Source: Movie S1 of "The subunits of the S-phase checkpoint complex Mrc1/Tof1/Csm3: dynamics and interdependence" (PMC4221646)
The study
The authors tag Mrc1, Tof1 and Csm3, three proteins that act together at DNA replication forks in budding yeast (Saccharomyces cerevisiae), with GFP. They ask where each protein is in the cell, how it binds chromatin and how it depends on its partners.

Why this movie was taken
Mrc1 is thought to work in S phase, so the authors followed it in living, exponentially growing MRC1-GFP cells (BY4741 background, no gene deleted). The caption mentions no drug; a separate movie shows these cells in hydroxyurea. Green is Mrc1 fused to GFP; there is no separate DNA or cell-outline marker. Single panel. Cells were grown in minimal medium and imaged at 25°C on a spinning disc confocal microscope. Each frame is a maximum intensity projection of 11 planes 0.5 µm apart, taken every 5 min; the printed clock runs from 0 to 175 min. No scale bar is visible in the frames seen.

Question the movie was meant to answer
Where in the cell is Mrc1-GFP over the cell cycle, and does its location change with time?

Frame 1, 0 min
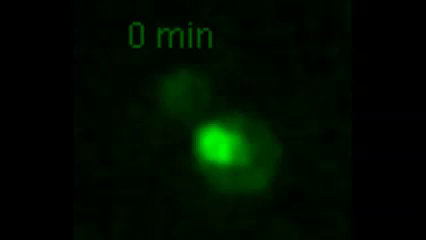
Mrc1 travels with the budding yeast replication fork, where Tof1 and Csm3 help it couple the helicase to the polymerase. When forks stall, it relays the signal from Mec1 to the Rad53 kinase. Other work shows that its expression peaks around G1/S and that it is an unstable protein, so its nuclear pool could rise and fall with each cycle. Yeast divides with its nuclear envelope intact, so Mrc1 must be imported to reach chromatin, and the nucleus itself has to move to the bud neck and stretch through it at mitosis. The movie asks whether unperturbed cells keep Mrc1-GFP in the nucleus throughout or only around S phase.

At the start, the larger cell holds nearly all its Mrc1-GFP in one compact, rounded compartment, almost certainly the nucleus, while its cytoplasm gives only a weak haze that may be partly autofluorescence. This nucleus lies against the side of the cell facing a smaller, dim body with no concentrated signal. That body is probably its bud, which would put the cell in S or G2 with an undivided nucleus near the neck. Without an outline marker, it could instead be a neighbouring cell low in Mrc1. The even nuclear signal cannot separate fork-bound from freely diffusing Mrc1.

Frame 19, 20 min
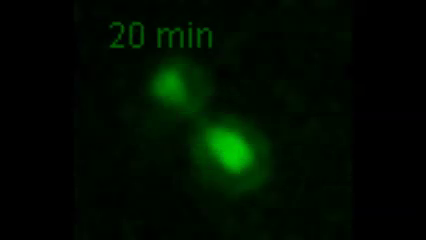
The cell is going through anaphase, and Mrc1-GFP stays in the nucleus throughout. At 5–10 min the undivided nucleus keeps its main mass at the mother side of the neck but puts a lobe back into the mother, perhaps as the spindle orients or the vacuole presses on it. By 15 min it has stretched along the mother-bud axis and a small signal has appeared just inside the bud; by 20 min the bud holds a distinct nuclear mass at its far side, with only a faint trace toward the neck. This settles the dim body as the bud, and puts the start of the movie in G2 or early mitosis. The speed fits anaphase spindle elongation, with pulling by cytoplasmic dynein probably helping, though neither is labelled.

Mrc1 is thus still nuclear after bulk replication should be finished, so nuclear residence alone does not report active forks. The mother nucleus dims by about 15% at its brightest point between 0 and 10 min, before it enters the bud, so turnover, bleaching or a change of nuclear shape must come first; only afterwards is its pool shared. The bud nucleus is dimmer than the mother's, perhaps because nucleoplasm is still moving through the neck.

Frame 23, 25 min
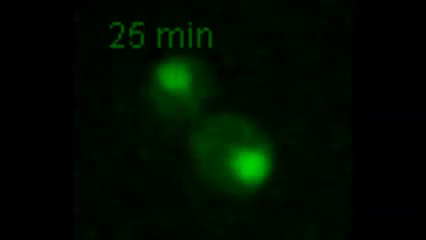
Late anaphase has carried the two nuclei to opposite ends of the mother-bud pair, and each keeps its own pool of Mrc1-GFP. The mother nucleus has changed most: it was elongated and pointed toward the neck, and is now round and pressed against the cortex farthest from the bud. The bud nucleus has also rounded up at the distal side of the bud.

Extension of the spindle by its sliding midzone microtubules probably drove the separation, with dynein pulling from the cortex. The rounding, and the absence of a visible bridge, suggest the nuclear envelope has divided or thinned beyond detection; cytokinesis cannot be judged without a membrane marker.

Since 10 min the bud's total signal has gained nearly as much as the mother's has lost, so her loss is mostly her nuclear Mrc1 being shared between two nuclei rather than destroyed. The mother nucleus remains brighter: the bud's peak is about 70% of hers, and its smaller nucleus holds roughly half as much above the cytoplasm. The cytoplasm stays dim, arguing against a large release of Mrc1 at mitosis, and the darker area in the mother is probably its vacuole.

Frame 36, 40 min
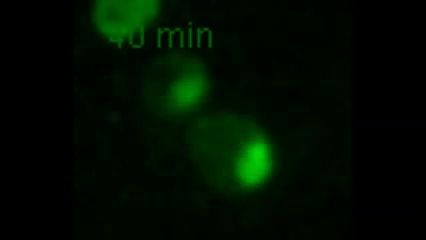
The pair has probably left mitosis: its two nuclei no longer sit at opposite poles, as they would if a long spindle held them there. The daughter nucleus stays at the distal cortex to 35 min, becoming elongated, then crosses by 40 min to the side nearer the mother. The mother nucleus stays at its far cortex but lengthens along it, perhaps moulded by the vacuole. Spindle disassembly would free both nuclei, and cytoplasmic microtubules probably moved the daughter's. In other work on haploid yeast, these microtubules orient toward the old division site in G1.

Mrc1-GFP remains nuclear in both, so if this is G1, it is not confined to S-phase nuclei. Neither pool is lost in these 15 min: the mother's brightness is steady, and the daughter's falls by only about a tenth at its peak as its nucleus lengthens. There is thus no sign of rapid Mrc1 destruction at mitotic exit.

A cell newly in view at the edge has signal throughout except a darker area, probably a vacuole. It could be a damaged or autofluorescent cell that drifted in, so it is weak evidence for cytoplasmic Mrc1.

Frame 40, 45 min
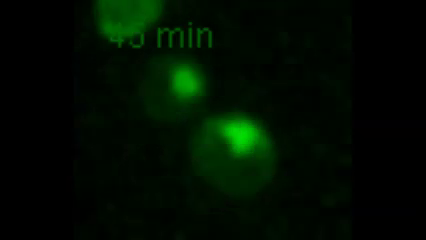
The mother's nucleus has now been released from its far-pole position too, which strengthens the case that the anaphase spindle is gone. Within 5 min it has left the distal cortex for the side of the cell nearer the daughter, and its outline has become angular, with one corner drawn out along the cortex roughly toward the old neck. Cytoplasmic microtubules pulling on the spindle pole body, which is embedded in the nuclear envelope, could produce both the move and the point. The vacuole pressing on the nucleus, or the cell rolling after separation, could also contribute.

The daughter's nucleus has shifted along its cortex and become compact. Its Mrc1-GFP is brighter at the peak than at 40 min, but the nucleus covers less area and the cell's total signal hardly changes, so the same pool has probably been concentrated by the change of shape; new synthesis is not needed to explain it. Mrc1 stays concentrated in both nuclei, and neither cell shows a recognisable new bud.

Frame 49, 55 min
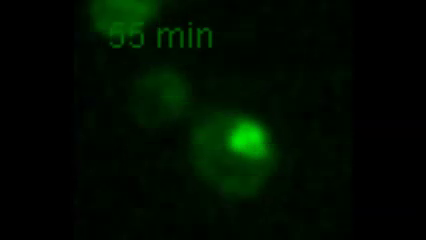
The two cells now differ sharply in their nuclear Mrc1. The daughter's nuclear pool dims slightly by 50 min, then collapses within 5 min to a faint, diffuse patch in a weak whole-cell haze, while the mother's nucleus stays bright. Shared bleaching cannot explain this, since the mother and the cell at the edge stay almost steady. Release into the cytoplasm does not explain it either: the daughter's haze does not rise, and the whole cell loses about 40% of its signal between 50 and 55 min. Either Mrc1 is destroyed very fast, or part of the nucleus has left the imaged depth, which is only about 5 µm; the daughter has also shifted position, which favours the second. In other work, small newborn daughters spend longer in G1 than mothers (PMC2756959), when Mrc1 synthesis would be low, so a low pool is plausible even if its sudden loss is not. Recovery would favour a focus change.

The mother's nucleus flattens along the cortex at 50 min, then becomes compact by 55 min, probably through microtubule forces or vacuole pressure. No new bud is recognisable.

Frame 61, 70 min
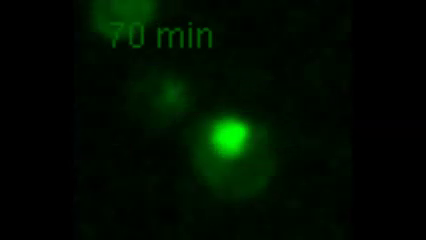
The mother is probably building up nuclear Mrc1 as it approaches or enters S phase, while its daughter stays low. Between 55 and 65 min the mother's nuclear Mrc1-GFP becomes brighter and fills a broader area, its total above the cytoplasm rising by about a third, and it remains intense at 70 min. Bleaching cannot cause a gain, so new synthesis and import are likely, matching the G1/S expression peak known from other work. Focus could add to it, and without a recognisable bud or a DNA marker, S-phase entry is unproven.

The daughter keeps only a small, weak nuclear spot, visible at 60 min, barely at 65 and again at 70. That flicker points to some focus change, but the pool has not come back in 15 min, so real depletion, as expected in a longer G1, remains possible. Its cytoplasmic haze stays about level, so the missing Mrc1 is not accumulating outside the nucleus.

The mother's nucleus has meanwhile shifted along the cortex toward the daughter, probably moved by cytoplasmic microtubules.

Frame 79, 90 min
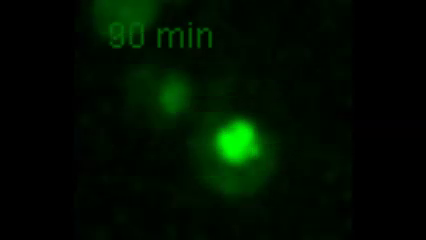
The mother keeps adding nuclear Mrc1 while a bud probably begins to form beside the loaded nucleus. Her bright area broadens, and its total above the cytoplasm rises by about another 30% from 70 to 90 min, likely an underestimate because the signal is near saturation. A faint haze just outside her, next to this nucleus, strengthens over the same 20 min. If this is a young bud, as seems likely, she is around S-phase entry and her Mrc1 began rising before it appeared, as synthesis in late G1 would predict. By 90 min her nucleus is notched, with a small lobe away from the daughter, perhaps from vacuole pressure or microtubule pulling.

The daughter is probably rebuilding its nuclear Mrc1, some 20 min behind its mother. Its weak nuclear patch strengthens by 80 min and becomes a well-defined oval by 90 min. A stepwise rise, with the whole cell's signal rising too, fits new synthesis and import as a small daughter finishes a longer G1. A gradual return of its nucleus to the imaged depth remains possible.

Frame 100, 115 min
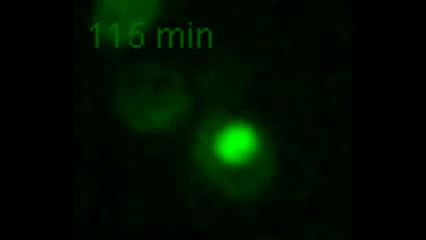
The daughter loses its concentrated nuclear Mrc1 again, this time abruptly. The nuclear pool strengthens to 100 min, is almost gone by 105, and by 115 min only a faint patch remains near the cortex within a whole-cell haze broken by darker areas, probably vacuole. The whole cell loses about a third of its signal within 5 min and the haze does not rise, so the protein has not simply moved to the cytoplasm. Proteolysis would have to be very fast: other work reports that the ubiquitin ligase SCF-Dia2 promotes Mrc1 turnover in checkpoint recovery, yet deleting DIA2 changed Mrc1's half-life only slightly in cells under replication stress (PMC4743919), so it is an uncertain cause here. The nucleus more likely left the imaged depth as it moved or the cell rolled. The steady refilling up to 100 min can still be a real rise.

The mother keeps strong nuclear Mrc1 throughout, its outline changing from notched to compact. The dim body beside its nucleus persists and is clearer at 100–110 min, making a growing bud more likely. If so, the mother is in S or G2 with its nucleus near the new neck, as at the start.

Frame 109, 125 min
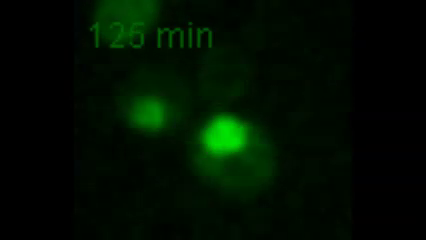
The daughter regains its concentrated nuclear Mrc1 within 10 min: a compact nuclear spot reappears by 120 min and brightens by 125 min. The cytoplasmic haze does not fall as this happens; instead the whole cell's signal rises by about 70%. Re-import of Mrc1 already in the cytoplasm would leave that total unchanged, so it cannot be the main cause. A nucleus returning to the imaged depth explains a rapid rise best, although new synthesis as the cell nears S phase may add to it.

The mother is probably in G2 or early mitosis. The dim body beside it is now larger and better outlined, which makes a bud the likely reading, and the undivided nucleus has moved to the cortex facing it, first elongated and then broad against that side, as at the start of the movie. Cytoplasmic microtubules probably pull it to the neck. Its Mrc1-GFP dims by roughly 10–15% at its peak by 125 min, much as it did before the first anaphase, and stays strongly nuclear, with no nuclear signal yet in the bud. Turnover after replication could produce this dip, but so could the spreading of the nucleus.

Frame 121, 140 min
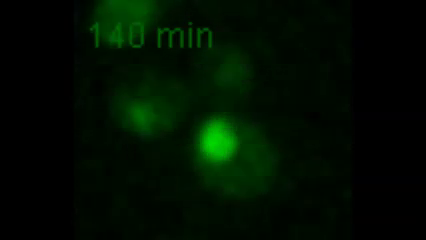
The mother enters anaphase again, which confirms the dim body as her bud. Her nucleus points into the neck by 130 min; by 135 min it is stretched, with a thin stalk leading to a small nuclear mass just inside the bud. By 140 min this mass is deeper in the bud, the stalk is no longer visible and the mother's nucleus has rounded up. The previous stretching came at 15 min, so her cycle takes about 120 min, plausible for minimal medium at 25°C.

Mrc1-GFP again stays nuclear through division, but the bud's share is very faint, peaking at only about a fifth of the mother's at 140 min. The bud's gain also falls short of the mother's loss, unlike in the first division, and its haze is weak too, so part of this bud probably lies outside the imaged depth. Unequal sharing of free Mrc1 may add to the difference: in other work, nucleoplasmic protein crosses freely in early anaphase, and the narrowing of the nucleus limits exchange only later (PMC4102450).

The daughter's nuclear signal dims at 130 min, partly returns at 135 and weakens again at 140. Such rapid reversals favour nuclear movement or focus over cycles of degradation and re-import.

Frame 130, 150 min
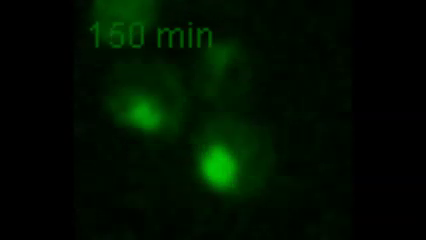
The mother is in a second late anaphase, with its spindle probably still driving the two nuclei apart. Its nucleus moves steadily from the neck side, through the middle of the cell's edge at 145 min, almost to the cortex farthest from the bud by 150 min. The bud nucleus meanwhile shifts to the distal side of the bud. Midzone sliding, with cortical dynein pulling, would explain movement at both ends. This arrangement approaches that at 25 min, supporting the cycle of about 120 min.

Mrc1-GFP remains concentrated in the mother's nucleus, which again argues against wholesale release at mitosis. The bud's share is clearer than at 140 min but still only about a third of the mother's in brightness, and its nucleus is drawn out toward the neck. That shape may reflect a thinning bridge or pressure from a vacuole, the probable identity of the darker area beside it.

The older daughter's nucleus is weak at 145 min, then brighter and more compact at 150, with the whole cell's signal up by about half. Import from the cytoplasm alone cannot add to that total, so this reversal within 5 min favours nuclear movement or focus.

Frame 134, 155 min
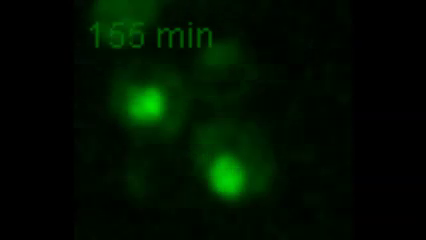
The daughter's nucleus regains a strong pool of Mrc1-GFP, now at least as bright as the mother's. It brightens sharply within 5 min and moves from the cell's margin toward its interior, and the daughter's cytoplasmic haze brightens with it. The mother changes much less, so a general change in illumination cannot explain the gain. Import of new Mrc1 before or during S phase may contribute, but nucleus and cytoplasm rising together suggest that the cell has mainly come back into the imaged depth. Its earlier dim spells therefore probably underestimated its Mrc1. A very faint patch beyond the daughter also appears in this same interval, which fits such a local change of depth; it could be a bud or a neighbouring cell, and is too weak to stage it.

The mother's nucleus slides farther along the cortex to its pole away from the bud. The bud nucleus loses its tail toward the neck and gathers at the distal side, still dim. This fits the end of spindle elongation and nuclear separation, though cytokinesis remains unseen.

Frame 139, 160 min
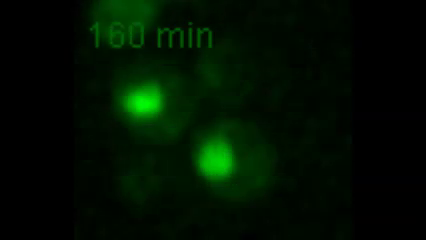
The mother and her new bud have probably left mitosis, because both nuclei give up the far-pole positions that a long anaphase spindle would hold. Within 5 min the mother's nucleus moves back from the distal cortex along the side facing the older daughter. The bud's nucleus shifts from its distal side toward the mother. The first division released its nuclei at 40–45 min, so this again fits a cycle of about 120 min. Spindle disassembly probably frees the nuclei and cytoplasmic microtubules reposition them, though neither is labelled.

The mother keeps her Mrc1 nuclear through this probable mitotic exit, while the bud's pool fades to a faint, diffuse patch. Turnover or a nucleus partly outside the imaged depth could explain that fading.

The older daughter's nucleus flattens and becomes the brightest of the three, so its recovery at 155 min holds. Mrc1 import around S phase may contribute, but compaction or better focus could too. The faint patch nearby is somewhat broader, but still cannot be called its bud.

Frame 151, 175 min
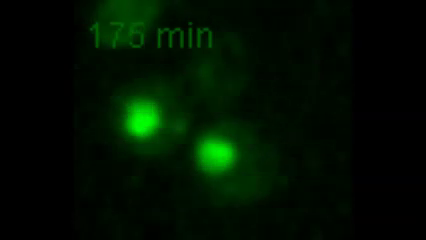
The mother holds her nuclear Mrc1 but has not clearly begun to rebuild it. Her nucleus rounds up by 165 min, then its brightest part intensifies by 170 and again by 175, while it keeps its place near the older daughter. The bright area shrinks at the same time and the total nuclear signal stays within about 10%, so compaction or better focus explains most of the change. This is also about when, 120 min earlier at 45–55 min, her pool was nearly level, before its increase of about a third by 65 min; the movie therefore stops before a second rise could be judged. The newest daughter stays low, with only a faint, variable patch, recalling the first daughter's low phase at 55–70 min; a longer G1 or poor focus would both fit.

The older daughter keeps a strong Mrc1 pool as its flattened nucleus rounds up and, by 175 min, shifts along the cell, perhaps pulled by microtubules. It has not visibly divided. The faint patch near it fades rather than grows, which weakens the bud reading.

Overall, the mother's Mrc1 is nuclear through two divisions: its amount falls as each anaphase shares it out and is clearly refilled once, while its compartment stays the same. The daughters' dim spells leave brief nuclear loss unresolved.

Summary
Mrc1 acts at replication forks, and because budding yeast keeps its nuclear envelope through mitosis, Mrc1 must be imported to reach chromatin. This movie follows one mother through two divisions. Starting budded, she holds her nucleus near the neck, stretches it through at 15 min and separates the two nuclei to opposite poles by 25 min; the bud gains nearly as much Mrc1-GFP as she loses. By 40–45 min both nuclei have left those poles, probably after spindle disassembly. Her nuclear Mrc1-GFP then rises from about 55 to 90 min, by some three quarters or more, probably through synthesis and import around G1/S. A bud begins to show by about 90 min and is clearer from 100–110 min, anaphase recurs at 135 min and release at 160 min, giving a cycle of about 120 min. By 175 min her nucleus is more compact and brighter at its peak, but its total has hardly changed.

The first daughter's Mrc1 collapses at 55 min, recovers gradually to 100, nearly vanishes at 105–115, then fluctuates before becoming strong from 155 min. She does not visibly divide again. The second daughter stays dim.

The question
Partly answered. In the mother, Mrc1-GFP stays concentrated in the nucleus at every stage seen: beside the neck (0 min), through anaphase (15–25 and 135–150 min), after probable mitotic exit (45 and 160 min) and during the probable approach to S phase (55–90 min). Its compartment does not change; the nucleus carrying it moves, and its amount falls as it is shared at division and rises once in between. Nuclear residence is therefore not restricted to S phase. The daughters leave a gap: their faint, diffuse signal (55 and 105–115 min in the first; 160–175 in the second) could mean low Mrc1 or a nucleus outside the imaged depth of about 5 µm. Release into the cytoplasm is less likely, because the first daughter's haze did not rise when her nuclear signal fell. Stages are inferred without DNA or cell-outline markers, from one small lineage.

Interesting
The mother's nuclear Mrc1 begins to rise 15–30 min before a bud is recognisable and peaks near budding, as a pulse of synthesis in late G1 would predict. Confidence is moderate: one cycle is seen, near-saturation hides part of the gain, and the movie ends before a second rise could be confirmed. Integrated nuclear intensity in many cells with Whi5 and spindle pole markers, plus Western blots of synchronised cultures, would test this.

The bud nucleus looks dimmer in both divisions, at about 70% of the mother's brightness at 25 min and a third at 145–150 min. Focus probably exaggerates the second. In the hydroxyurea movie, a dividing MRC1-GFP cell ends with nearly equal nuclei, so unequal inheritance is not a rule; I am unsure of it here. A histone-mCherry reference and deeper stacks would test it.

The first daughter's sudden dimming and recovery (50–55, 100–125 and 130–155 min) changes the whole cell's signal, while the mother stays far steadier. Nuclear movement or focus is likeliest; export and re-import would leave the total unchanged. A constitutive nuclear marker in the same cell would settle it, and blocking synthesis would test turnover.

